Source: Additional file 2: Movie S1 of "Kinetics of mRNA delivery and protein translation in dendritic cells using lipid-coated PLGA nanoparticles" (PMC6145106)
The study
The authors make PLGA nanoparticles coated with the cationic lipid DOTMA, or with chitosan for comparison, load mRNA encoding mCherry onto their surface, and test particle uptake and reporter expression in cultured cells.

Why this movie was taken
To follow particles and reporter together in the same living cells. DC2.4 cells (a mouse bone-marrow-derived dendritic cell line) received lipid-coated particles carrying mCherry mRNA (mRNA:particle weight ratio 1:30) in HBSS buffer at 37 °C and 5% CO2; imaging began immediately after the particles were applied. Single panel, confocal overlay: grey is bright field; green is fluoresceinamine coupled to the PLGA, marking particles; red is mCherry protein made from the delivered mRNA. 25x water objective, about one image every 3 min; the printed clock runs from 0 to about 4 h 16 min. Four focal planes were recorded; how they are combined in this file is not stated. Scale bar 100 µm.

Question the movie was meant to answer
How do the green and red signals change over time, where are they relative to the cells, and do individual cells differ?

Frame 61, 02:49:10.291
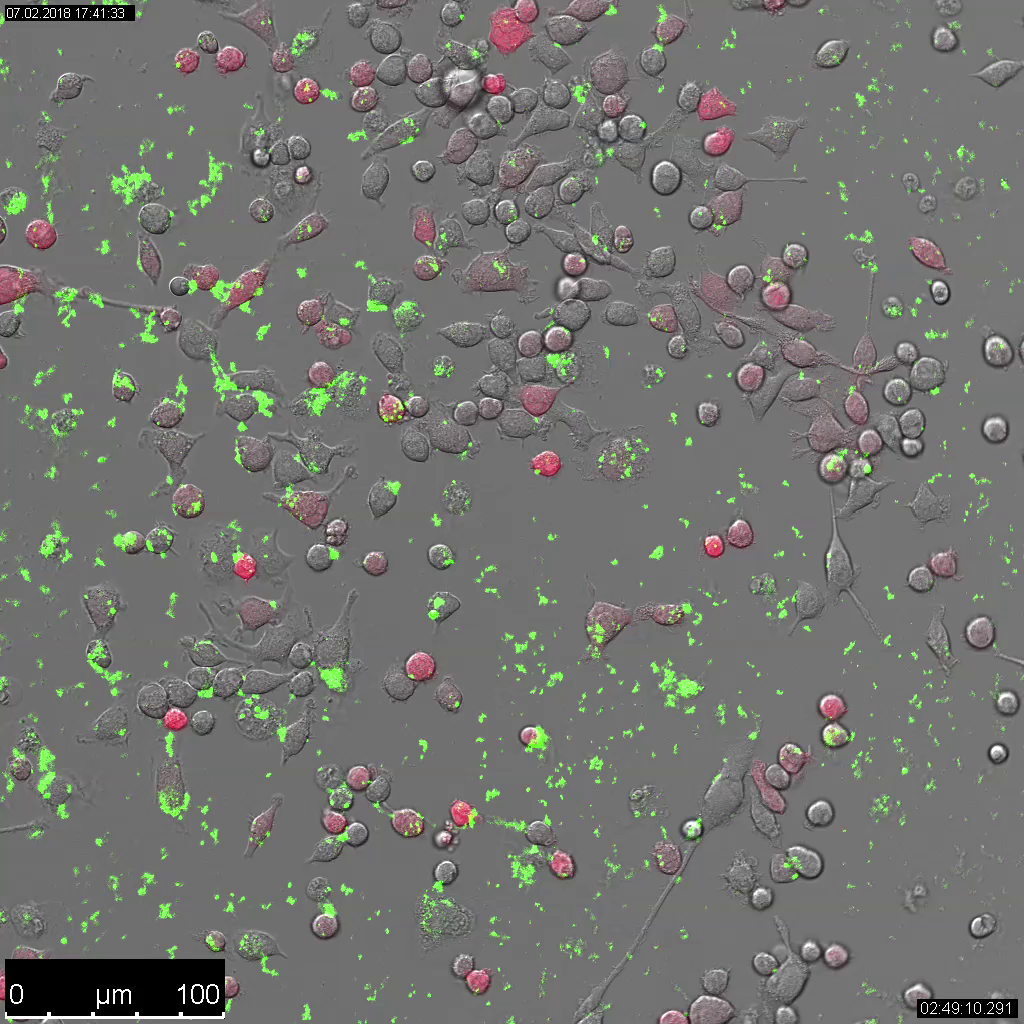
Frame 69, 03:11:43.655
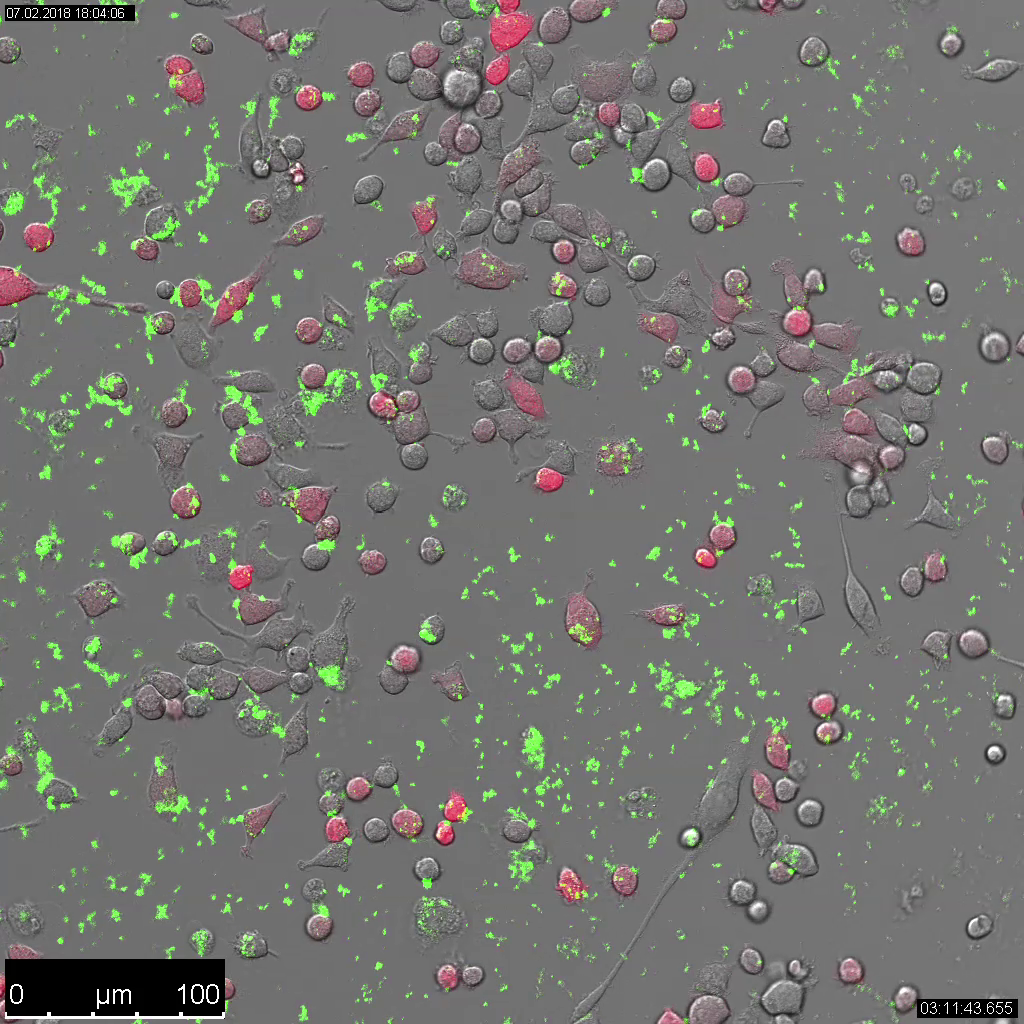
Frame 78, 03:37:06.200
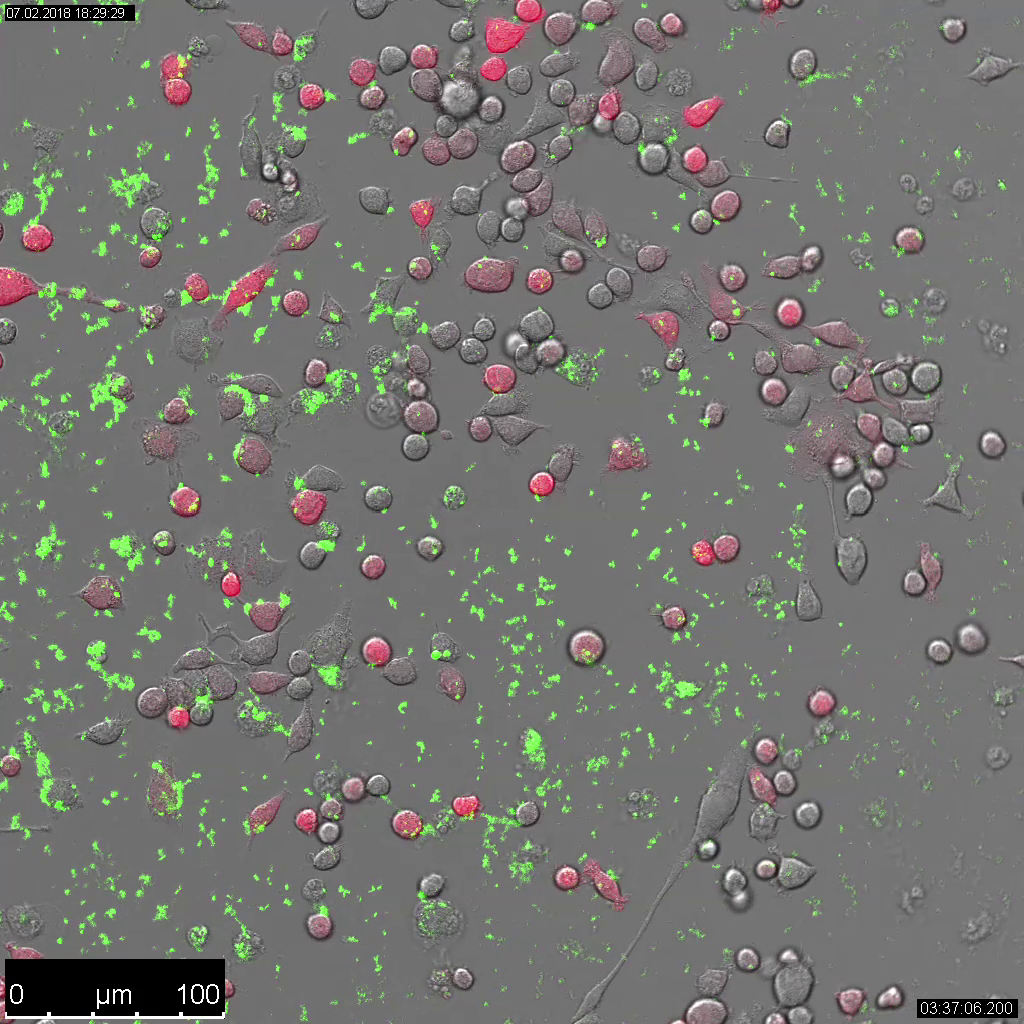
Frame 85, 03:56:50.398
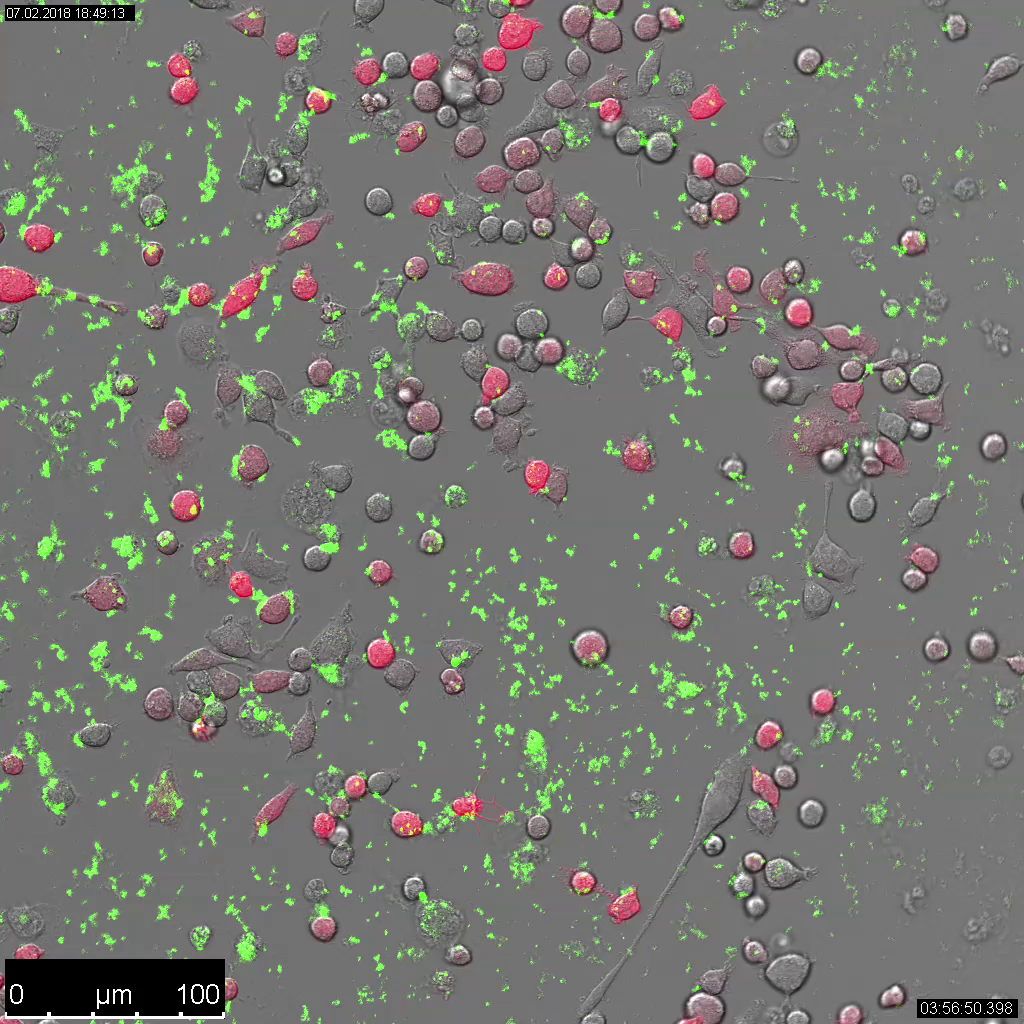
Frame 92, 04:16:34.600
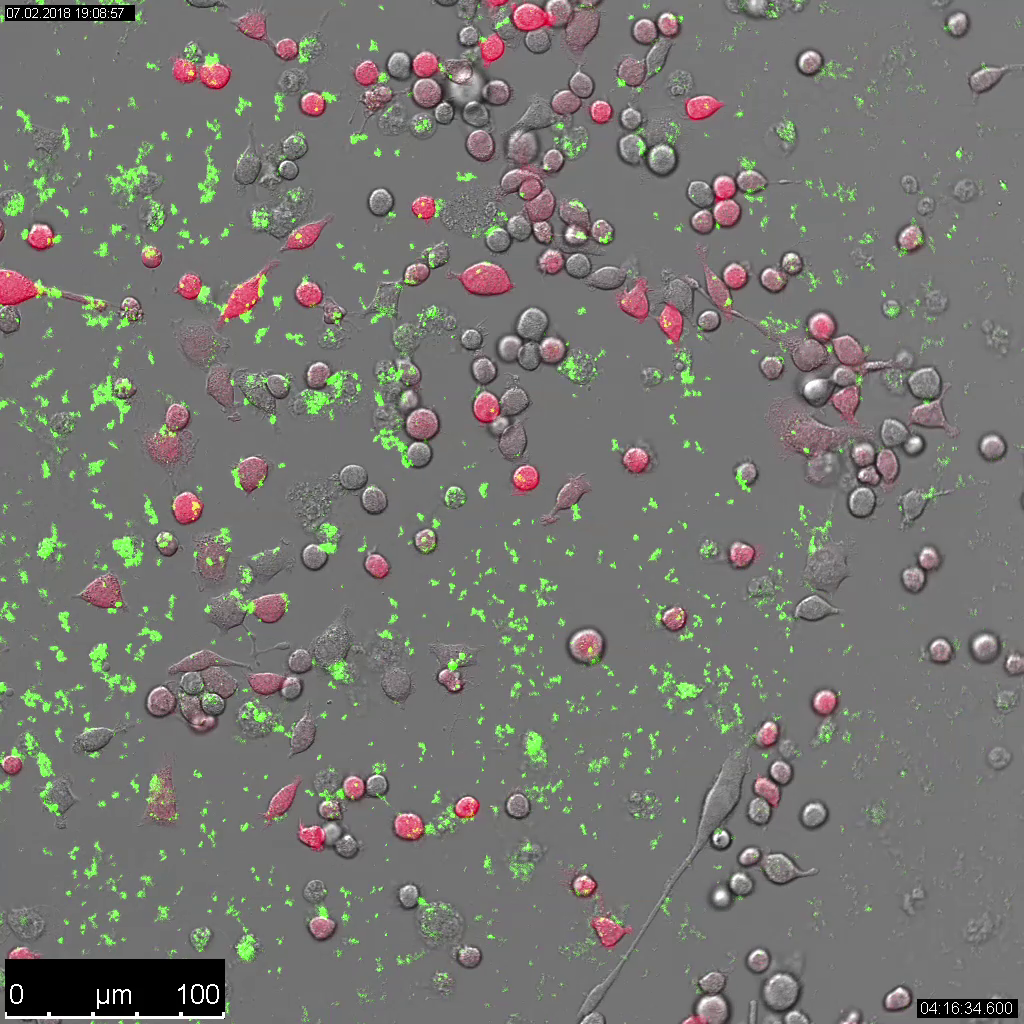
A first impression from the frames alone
Expressing cells lose all mCherry within one or two frames by a swelling, lytic-looking death, mostly in the last 90 min. Seen: several cells keep a strong reporter signal, then become mCherry-free ghosts or granular remnants within about 3-6 min. The angular cell is broad and pale at frame 81 and a flat ghost with a nuclear outline by frame 84. A neighbour in the central group becomes a translucent balloon by frame 78. Most losses fall after about 2 h 49 min. Known: cytosolic protein escapes when the plasma membrane ruptures, and dendritic cells can die lytically after innate sensing or lysosomal damage. Inference: endosomal rupture, RNA sensing or late membrane damage could trigger pyroptosis-like or necrotic lysis, which would limit antigen output and also release antigen. HBSS starvation and illumination are equally possible, and loss is easiest to notice in bright cells.

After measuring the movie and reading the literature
Glowing dendritic cells burst, but so do others
In one movie, 16 dendritic cells that had made the red reporter burst and lost it, mostly within one 3-minute frame, but at least 11 cells in the same field burst before any of them was red, and the losses look late only because there are more red cells to lose later.

No control well, rupture dye or second movie is available, so the cause cannot be tested here. What can be tested is whether the losses are real, late and special to expressing cells.

They are real. Sixteen red cells become colourless ghosts or granular remnants, most in one frame. The clearest, at (311,504), is compact and red at frame 81, 34% larger and paler at 82, and at 83 an mCherry-free ghost with its nucleus outlined. Ten other candidates were cells that moved, lifted or left the field. In the 16 the remnant stays in focus, and total red keeps rising, so focus and bleaching do not explain them. Membrane rupture is the natural reading. Swelling is less general than the first reader implied: area grew beforehand in 2 of 9 measured cells, and a balloon is visible in about 6 of 16.

They are late only as a count. Twelve of 16 come after frame 60, but red cells rise from none at frame 21 to 102 at frame 91. Per red-cell-hour the rate is 0.088 before and 0.087 after. The intervals are wide, so a modest change could be missed.

They are not special to expressing cells. At least 11 cells turn into ghosts by frame 20, before any cell is red, and some ghosts are present in frame 1. Lysing red cells are not more particle-laden than other red cells. They ranked brighter in one comparison (p=0.008) but not with a matched cut-off (p=0.14). Because my brightfield count failed, I cannot say whether red cells lyse at a higher or lower rate than the rest.

Six early lyses fall in frames 5-7, as particles first arrive. This would suit the fast necrosis known for cationic carriers (PMC4650577), but the cluster is post hoc and weak (p=0.15, or 0.047 with a cell added later), and the buffer was changed at the same time. Pyroptosis looks similar (PMC6294780); shape cannot decide.

The paper does not report lysis. Its toxicity assay used blank particles at an endpoint (Fig. 5), and Fig. 8 shows later survivors. Its single-cell curves chose cells by their state in frame 80 (Fig. 9), so cells that had already lost their red were left out of the transfected group. That selection is the practical point. Overall this is a new example of a known kind of death, with the trigger open.

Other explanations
1. Pyroptosis or RNA-sensing lysis set off by delivery. For: rupture after swelling in some cells, as in pyroptotic macrophages that swell 30-50% over about 13 min (PMC6294780). Against: swelling measured in only 2 of 9 cells; shape is not specific; 11 cells lyse within 54 min with no mCherry; no rise in rate per red-cell-hour. Lysing cells ranked bright (0.70, p=0.008) without a matched cut-off, which favours this rival, but 0.61, p=0.14 for mean and 0.50, p=0.28 for total red with one. About 12% for some events.
2. HBSS, handling or light. For: medium replaced by HBSS just before recording; ghosts at frame 1. Against: nothing decisive. About 40%.
3. Apoptosis then secondary necrosis. For: blebbing at (323,325); the two refractile cells. Most red cells instead go straight from an intact outline to a ghost. A minority.
4. Focus, detachment or movement. True of ten rejected candidates; the 16 leave an in-focus remnant. Maximum projection of four planes is described in Methods, but not stated for this file. Under 3%.
5. Bleaching or display scaling: excluded by neighbours and the rising total.

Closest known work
Nearest: PMC4650577 (opened, passages): cationic liposomes, PEI and chitosan cause acute necrosis with swollen granular cytoplasm and ruptured membrane, earliest after 5 min, through impaired Na+/K+-ATPase, in lung cells, A549, fibroblasts, peritoneal macrophages and lymphocytes. Same: cationic lipid carrier, fast lytic morphology. Differs: no DC2.4, PLGA core or mRNA reporter in the passages read. Left as new: only the example itself, reporter-positive DC2.4 cells lysing in this movie at a flat rate per red-cell-hour; the cause is not shown to be the same.
PMC6294780 (opened, passages): single-macrophage pyroptosis, swelling then sudden rupture; known inflammasome triggers.
PMC6994697 (opened, passages): label-free 3 min/frame imaging separating lytic death from apoptosis and secondary necrosis; other cells and drugs.
PMC9345407 (opened, passages): cationic carbon dots, caspase-1-dependent pyroptosis in THP-1 macrophages; endpoint assays.
Searches gave no hit on single-cell lysis of mRNA-expressing dendritic cells; titles and abstracts only.

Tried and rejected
Brightfield cell count for a denominator: missed many clustered cells and marked particles, so no rate for non-red cells and no red/non-red ratio is claimed. Static-ghost detector: also marked living cells; replaced by hand-read strips, so the negative tally is a minimum and not blinded. Early cluster at particle arrival: not robust (p=0.15 or 0.047, post hoc). Brightness rank: significant without a matched cut-off (p=0.008), not with one (p=0.14). Green-load rank: none. Late acceleration: gone after dividing by red-cell time. General swelling: 2 of 9 measured. Limits: red-cell counts come from watershed on a compressed overlay; one of 16 cells could not be matched for ranking; 16 events leave wide intervals.

